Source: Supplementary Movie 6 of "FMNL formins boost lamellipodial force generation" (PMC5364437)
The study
The authors reduce or remove FMNL2 and FMNL3, two formins (proteins that help assemble actin filaments) found at the lamellipodium tip, in cultured migrating cells, mainly B16-F1 mouse melanoma cells. They then test what these formins do in lamellipodia, the thin sheet-like protrusions at the cell front, and in migration.

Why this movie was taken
It compares the protruding edge of a control cell (left, "mock RNAi") with that of a cell in which both formins were knocked down (right, "FMNL2/3 RNAi", one short hairpin RNA acting on both). Both express EGFP-lifeact, which binds actin filaments and is shown in greyscale; brighter means more labelled actin. Time-lapse fluorescence microscopy; B16 cells were plated on laminin-coated glass for live imaging. Each panel shows only part of a cell. The printed clock is in minutes and seconds, from 00:00 to 01:52; 113 frames, so about 1 s apart. Scale bar 3 µm.

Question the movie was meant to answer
How do the shape, actin organisation and movement of the lamellipodium over time compare between the control and the FMNL2/3-knockdown cell?

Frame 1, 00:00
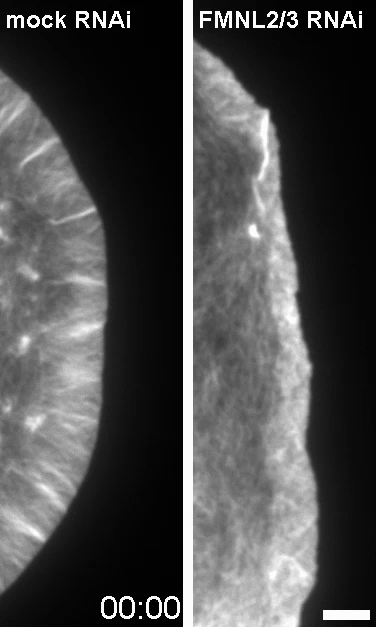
A lamellipodium is a thin sheet of actin that pushes the cell front forward. From other work, Arp2/3 complex, switched on by Rac and WAVE at the membrane, branches new filaments. Their barbed ends elongate against the membrane while the network flows rearward and is taken apart behind. FMNL2 and FMNL3 sit at the tip, where they can nucleate filaments or speed their elongation, so removing them tests whether branching alone builds a normal, effective protrusion.

EGFP-lifeact shows that the control cell has a broad lamellipodium, roughly 3–4 µm deep, with a smooth convex front. Its actin is ordered: straight bundles, probably microspikes, run through the network roughly perpendicular to the membrane and end at or near it. Bright actin clusters lie behind.

The knockdown cell still assembles a lamellipodium, so these formins are not strictly required for one, allowing for residual protein. But its actin-rich band is narrower, about 2 µm along much of the front, its edge is slightly jagged, and its network is mottled with few radial bundles. One prominent bundle instead lies nearly parallel to the edge, perhaps a microspike that has tilted or folded back. Protrusion and flow cannot be judged from one frame, and these are single cells.

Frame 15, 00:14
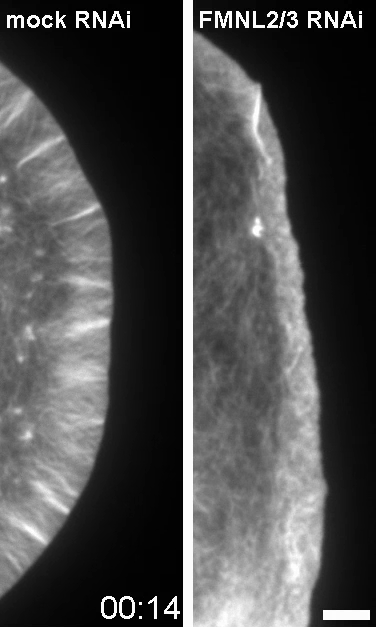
Both cells are protruding, so actin assembly at the tip outpaces rearward flow in each. The control front advances roughly 0.3–0.4 µm in 14 s and stays smooth. Its microspikes keep their spacing and still reach the moving edge, which suggests their filaments keep elongating there. The actin clusters behind shrink and fragment.

The knockdown front also advances, but unequally: about 0.2–0.3 µm mid-front, slightly less than the control, and 0.6–0.7 µm farther down. Losing these formins has therefore not stalled protrusion here; branched nucleation by Arp2/3, with other elongation factors or residual formin, probably sustains it. Its mid-front actin band stays shallow, a little under 2 µm, so disassembly behind roughly keeps pace with assembly at the tip. Small bumps shift along the front. A short hooked bundle appears within the band, then straightens and slants, lagging behind the edge. The outer end of the large bundle slides about 2 µm sideways along the membrane, while a bright actin cluster just behind the band barely moves, so the slide is not drift of the cell. Bundles here seem poorly held perpendicular to the edge.

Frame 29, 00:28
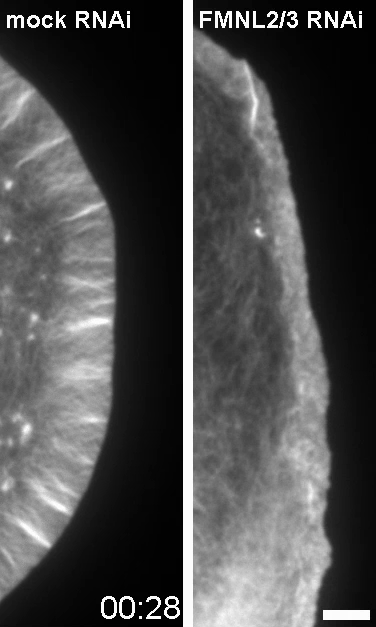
Both fronts are still advancing, but control protrusion has slowed to about 0.2 µm in 14 s at mid-front, while the knockdown front gains unevenly, from about 0.3 µm mid-front to 0.5–0.7 µm just below it. Losing these formins therefore still does not block pushing in this cell; local push is probably less evenly coordinated, as a new bump forms low on the front and persists while an older one flattens.

Control microspikes nearly hold their positions and angles and keep reaching the edge, consistent with sustained tip elongation and anchoring. Some actin clusters behind brighten or reappear, so they turn over rather than simply vanish.

In the knockdown, the large bundle's outer end slides another 1.5 µm or so along the membrane. Its inner tail fades, and its bend now bows toward the edge, suggesting a bundle being dragged and bent by the surrounding network. The short slanted bundle fades within seconds, probably by disassembly or dispersal. The actin band stays about 2 µm deep mid-front.

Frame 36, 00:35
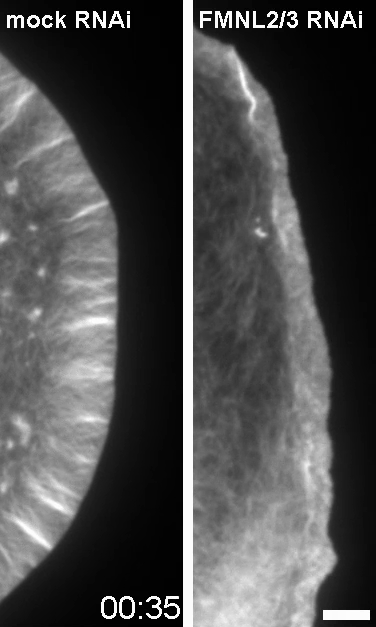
Both fronts keep protruding, and the contrast in how their filaments are organised sharpens. The control cell gains only about 0.1–0.2 µm in 7 s, fairly evenly, and its microspikes hold place and still reach the edge, so assembly there remains coordinated. The clusters behind keep changing shape, consistent with turnover.

The knockdown cell gains about 0.3 µm mid-front, but little elsewhere. The low bump pushes out roughly 0.4 µm and becomes pointed while the edge just beyond it recedes slightly, so neighbouring stretches of membrane behave differently. Locally stronger assembly, or weaker membrane or adhesion restraint, could each explain this.

The large bundle's outer end slides about another 1 µm along the membrane, and its inner end kinks into a hook, as expected if the bundle buckles under the surrounding network. Farther along, a bright patch gives way to a streak nearly parallel to the edge at the rear of the band, perhaps filaments compacted or realigned there rather than a displaced microspike.

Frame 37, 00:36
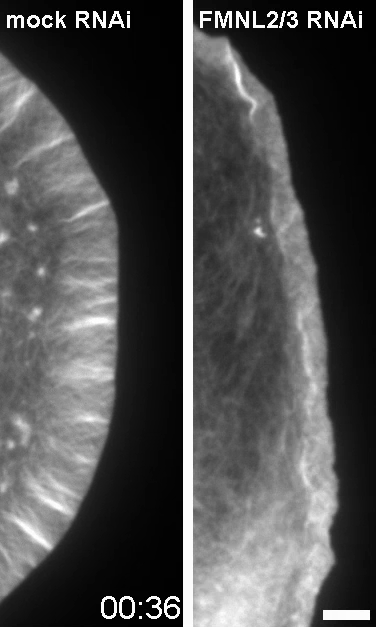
The control lamellipodium barely changes in this second: its microspikes and clusters hold place, as expected for so short a step.

The knockdown front looks strongly remodelled. Its upper and middle parts advance about 0.1–0.4 µm, while a bulge farther down recedes roughly 0.2–0.3 µm and the edge beyond it moves out. The cell as a whole changes as much as it normally does in about 5 s, and its signal steps up slightly at the same moment, so about 5 s are probably missing from this cell's recording. I would read the direction of change here, but not its rate.

Actin assembly still pushes the knockdown edge forward, but neighbouring stretches keep gaining and losing ground separately. Toward the lower mid-front, the actin band narrows from about 2.3 to 1.6 µm, and a bright seam appears along its rear, with a curved streak farther along. This fits filaments being compacted or realigned there, though folding of the sheet could also brighten the seam. The large bundle keeps its hook.

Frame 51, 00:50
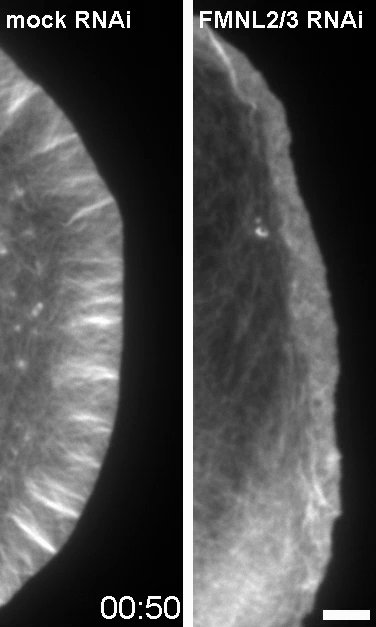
The knockdown cell rebuilds depth at its mid-front. The actin band there deepens from about 2 to nearly 3 µm as the edge advances roughly 0.5–0.8 µm, steadily this time. Assembly is again outpacing disassembly, so the earlier thinning was a temporary imbalance rather than a fixed defect. The bright seam drifts about 0.5 µm rearward as it fades, leaving faint edge-parallel strands lower down; its filaments probably flow back and disperse or disassemble. Farther down, the earlier point flattens and the edge retreats about 0.3 µm, while a new small point forms higher up, so advance remains uneven.

The large bundle's outer end slides on along the edge, and the bundle dims faster than the network around it and partly straightens, probably losing filaments.

The control gains only about 0.2–0.35 µm, evenly. Its microspikes keep meeting the membrane, though one develops a bent rear end, and several actin clusters behind disappear. In this pair, the two cells so far differ more clearly in bundle order than in forward advance.

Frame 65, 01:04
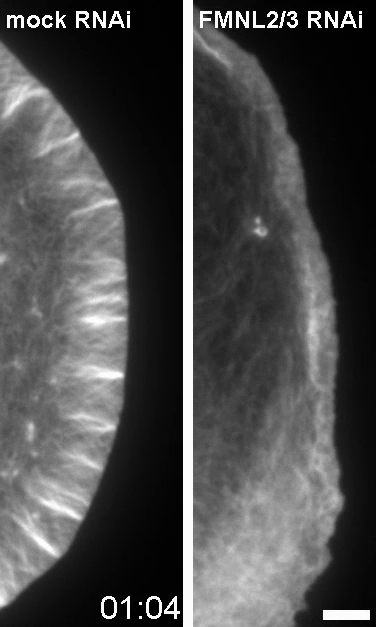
Protrusion becomes patchier in the knockdown cell: its upper front gains up to about 0.5 µm, mid-front nearly stalls in places, and the lowest visible stretch retreats by 0.3–0.5 µm. The mid-front actin band narrows again, from nearly 3 to a little over 2 µm, mainly because its rear boundary moves forward. Disassembly therefore again probably outpaces assembly there.

Between 00:55 and 00:57 a bright actin streak several micrometres long appears close behind a bump in the mid-front edge, where a notch links it to the membrane. Such speed fits existing filaments collapsing sideways, or a brief fold of the sheet, better than gradual new assembly. The streak then drifts 0.3–0.4 µm rearward and dims into a seam along the band's rear, so such seams can begin inside the band, not only at its rear as I suggested at 00:35. The large bundle's inner end withdraws about 3 µm as the bundle fades, through disassembly or sliding out of view.

The control front gains 0.1–0.3 µm, least at the upper end of its mid-front. The bent microspike straightens, but the bundle nearest the upper flank now bends over near its tip, which stays at the membrane.

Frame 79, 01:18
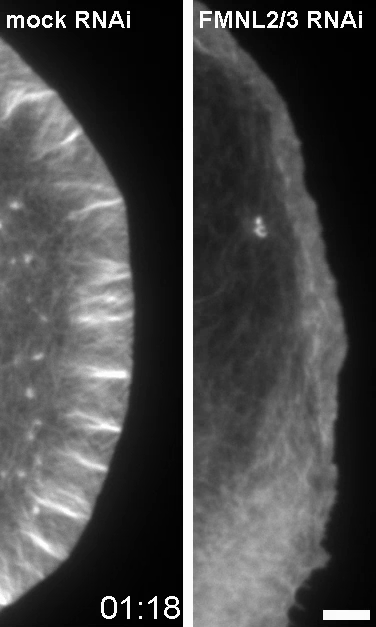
The knockdown cell's mid-front swings back to growth. Its edge advances about 0.5–0.6 µm where it had nearly stalled, and the actin band deepens by about 0.5 µm, to nearly 3 µm, as the seam along its rear fades within about 10 s. This second thinning-and-recovery suggests that the balance between assembly and disassembly fluctuates locally. The seam's filaments probably disperse or disassemble.

The advance makes a new bulge, while the edge farther down retreats by up to about 0.5–0.6 µm and the first thin spikes show along its lowest stretch, so protrusion remains uncoordinated. Between bulge and retreat, the band separates from the mesh behind along a narrow actin-poor gap, perhaps where disassembly is locally strong. Higher up, a short edge-parallel streak appears at the band's rear around 01:13 and is fading by 01:18. The large bundle is nearly gone from view.

The control again gains about 0.2–0.4 µm across mid-front, its microspikes still reaching the membrane. They are not fixed in angle, though: the upper-flank bundle swings well away from perpendicular and forms a kink, and some mid-front neighbours converge at their tips. From other work, microspikes can flow sideways, driven by assembly at the membrane (PMC7239657). Small actin spots multiply behind the lamellipodium; they could be endocytic or adhesion-related, which lifeact alone cannot distinguish.

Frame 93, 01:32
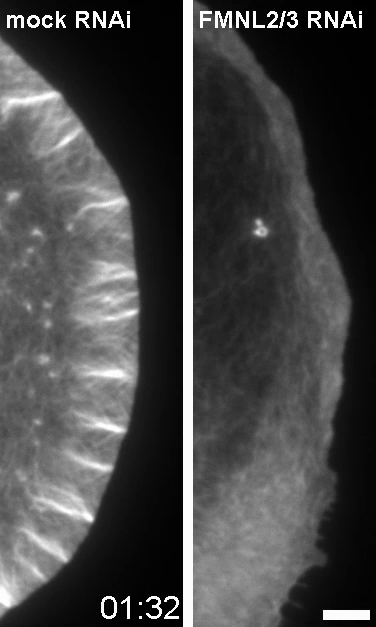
The knockdown cell's protrusion travels sideways along its front: the bulge's peak shifts about 2.5 µm up the edge as that stretch gains roughly 0.7 µm, while the old peak stalls and the edge below retreats by up to 0.4 µm. New assembly probably takes over beside a stretch where it is slowing, although shifting adhesion or membrane restraint could contribute. Beneath the new peak the actin band reaches about 3 µm, so without normal FMNL levels the cell can still build a deep network locally.

The band looks less mottled and its upper edge smoother, while the last short edge-parallel streaks fade and the gap behind the band lower down blurs; some of this may simply follow the band's steady loss of signal. No radial microspikes form. At the lowest, retreating stretch, the thin spikes lengthen as the edge withdraws between them, probably retraction fibres still attached to laminin.

The control gains 0.2–0.4 µm across mid-front. One upper microspike bends at its rear while its tip stays at the membrane, suggesting anchored tips and freer rear ends. The upper-flank bundle loses its kink the same way: its rear swings into line and it becomes a straight, oblique bundle about 4 µm long, the brightest in view.

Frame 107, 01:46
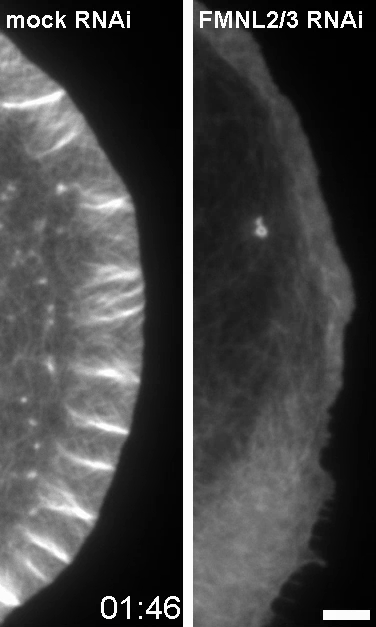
The knockdown cell enters a third thinning phase. Beneath the bulge's peak, the actin band shrinks from about 3 to about 2 µm while the edge gains only about 0.2–0.3 µm, because its rear boundary moves forward. Disassembly is again probably outpacing assembly, and by 01:46 a faint edge-parallel seam lines the rear of the band, as in earlier episodes.

Protrusion continues to shift up the front: the stretch above the peak gains roughly 0.5–0.6 µm, the stretch just below stalls or slips back by 0.2 µm, and the edge farther down retreats by about 0.3–0.5 µm. There the thin spikes become more exposed as the membrane withdraws, which strengthens the case for retraction fibres over newly growing filopodia.

The control gains 0.2–0.35 µm across mid-front but only about 0.1 µm toward its upper flank, where order loosens: from about 01:37 one microspike's tip falls behind, and by 01:46 its bright part ends roughly 1 µm short of the edge, so elongation there has probably slowed or stopped. The other microspikes still reach the membrane. The bent upper microspike loses its curved tail and thickens as a fine neighbouring bundle closes on it; that neighbour's rear ends in a bright actin spot of uncertain origin.

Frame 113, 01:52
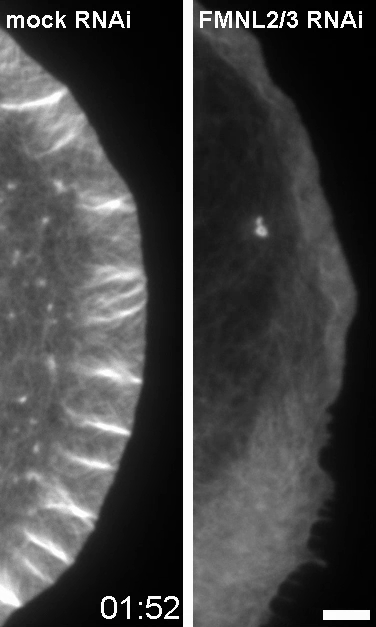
The knockdown cell's third thinning phase persists. Its recording stops changing after about 01:49, so only the first 3 s can be read as behaviour. In that time the edge gains 0.1–0.2 µm at and just below the bulge, smoothing its corner, while the band keeps its depth, about 2 µm under the peak and roughly 1.5 µm below it. The rear seam sharpens and bends to follow the bulge, as expected if filaments are being gathered there. Farther down the edge withdraws slightly around the probable retraction fibres.

The control front gains about 0.15 µm evenly across mid-front over the full 6 s, its microspikes mostly still reaching the membrane; the one that fell behind near the upper flank remains short of it. The bright spot at the rear of the fine upper bundle persists but changes shape.

Across the movie, the knockdown cell keeps protruding, but with a fluctuating band, uneven edge and no lasting radial microspikes. Its band's lifeact signal also falls by more than half while the control's holds steady, through actin loss, bleaching or both. This suggests FMNL2/3 support lamellipodial organisation and evenness of advance, although two cells cannot establish that.

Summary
A lamellipodium advances when actin assembly at its tip outpaces rearward flow, while disassembly behind sets its depth. From other work, Arp2/3 branches the network and tip formins nucleate or elongate filaments.

The control cell keeps this balance from 00:00 to 01:52. Its convex front gains about 2.3 µm at mid-front, smoothly, with a band 3–4 µm deep, and most microspikes keep reaching the membrane. They are not rigid: an upper-flank bundle swings about 40° between 00:50 and 01:32, and a neighbour's tip falls behind the edge after about 01:37.

The knockdown cell also protrudes, by roughly 2–3.5 µm along mid-front, but unevenly. A large bundle, nearly parallel to the edge at 00:00, slides along it, kinks by 00:35 and later disappears from view. The actin band, about 2 µm deep at first, deepens to nearly 3 µm by 00:50, narrows by 01:04, recovers by 01:18–01:32, then narrows to 2 µm or less by 01:46. Edge-parallel seams accompany the narrow phases, probably as filaments are compacted or realigned. Protrusion shifts up the front while the lowest stretch retreats, exposing probable retraction fibres from about 01:16.

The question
The movie answers partly. It clearly shows different shape and actin organisation in these two cells: the control has a deep, smooth lamellipodium with radial microspikes, whereas the knockdown has a narrower, fluctuating band, an irregular edge and almost no radial bundles (00:00, 00:35, 01:46). Cells in the study's EGFP-actin movie show the same contrast.

Movement differs in evenness: the control gains ground steadily, about 1.2 µm/min, while the knockdown advances, stalls and retreats locally (01:04–01:49). Its mid-front is not slower, but averaged over the whole visible front, retreat included, it gains less (about 1.0 µm/min). About 5 s seem missing at 00:35–00:36 and its panel is frozen after 01:49, so rates are approximate. The study's phase-contrast movie reports slower average protrusion after knockdown; this movie alone cannot show that. Edge advance does not measure force, and one cell per condition cannot establish cause.

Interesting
1. Control microspikes stand out more over time: intensity variation along the front nearly doubles while mean band signal stays flat, and neighbouring bundles converge from about 01:04. Filaments may be gathering into fewer, tighter bundles. Confidence is moderate. In other work, microspikes need Ena/VASP, which active FMNL2/3 cannot replace (PMC7239657), so imaging VASP and fascin in both cell types would test what is lost here.

2. The knockdown band's lifeact signal falls about 60%, but the mesh behind the retreating stretch falls only about 20%; the control band holds steady. Bleaching probably contributes, yet uneven loss suggests the front also loses actin. Confidence is moderate; a co-expressed volume marker would separate these.

3. Repeated band narrowing with seams suggests rearward disassembly or contraction periodically outruns tip assembly. Confidence in the narrowing is fairly high; confidence in the mechanism or a regular rhythm is low. Photoactivated actin, cofilin and myosin II imaging, myosin inhibition and FMNL re-expression could separate these explanations.

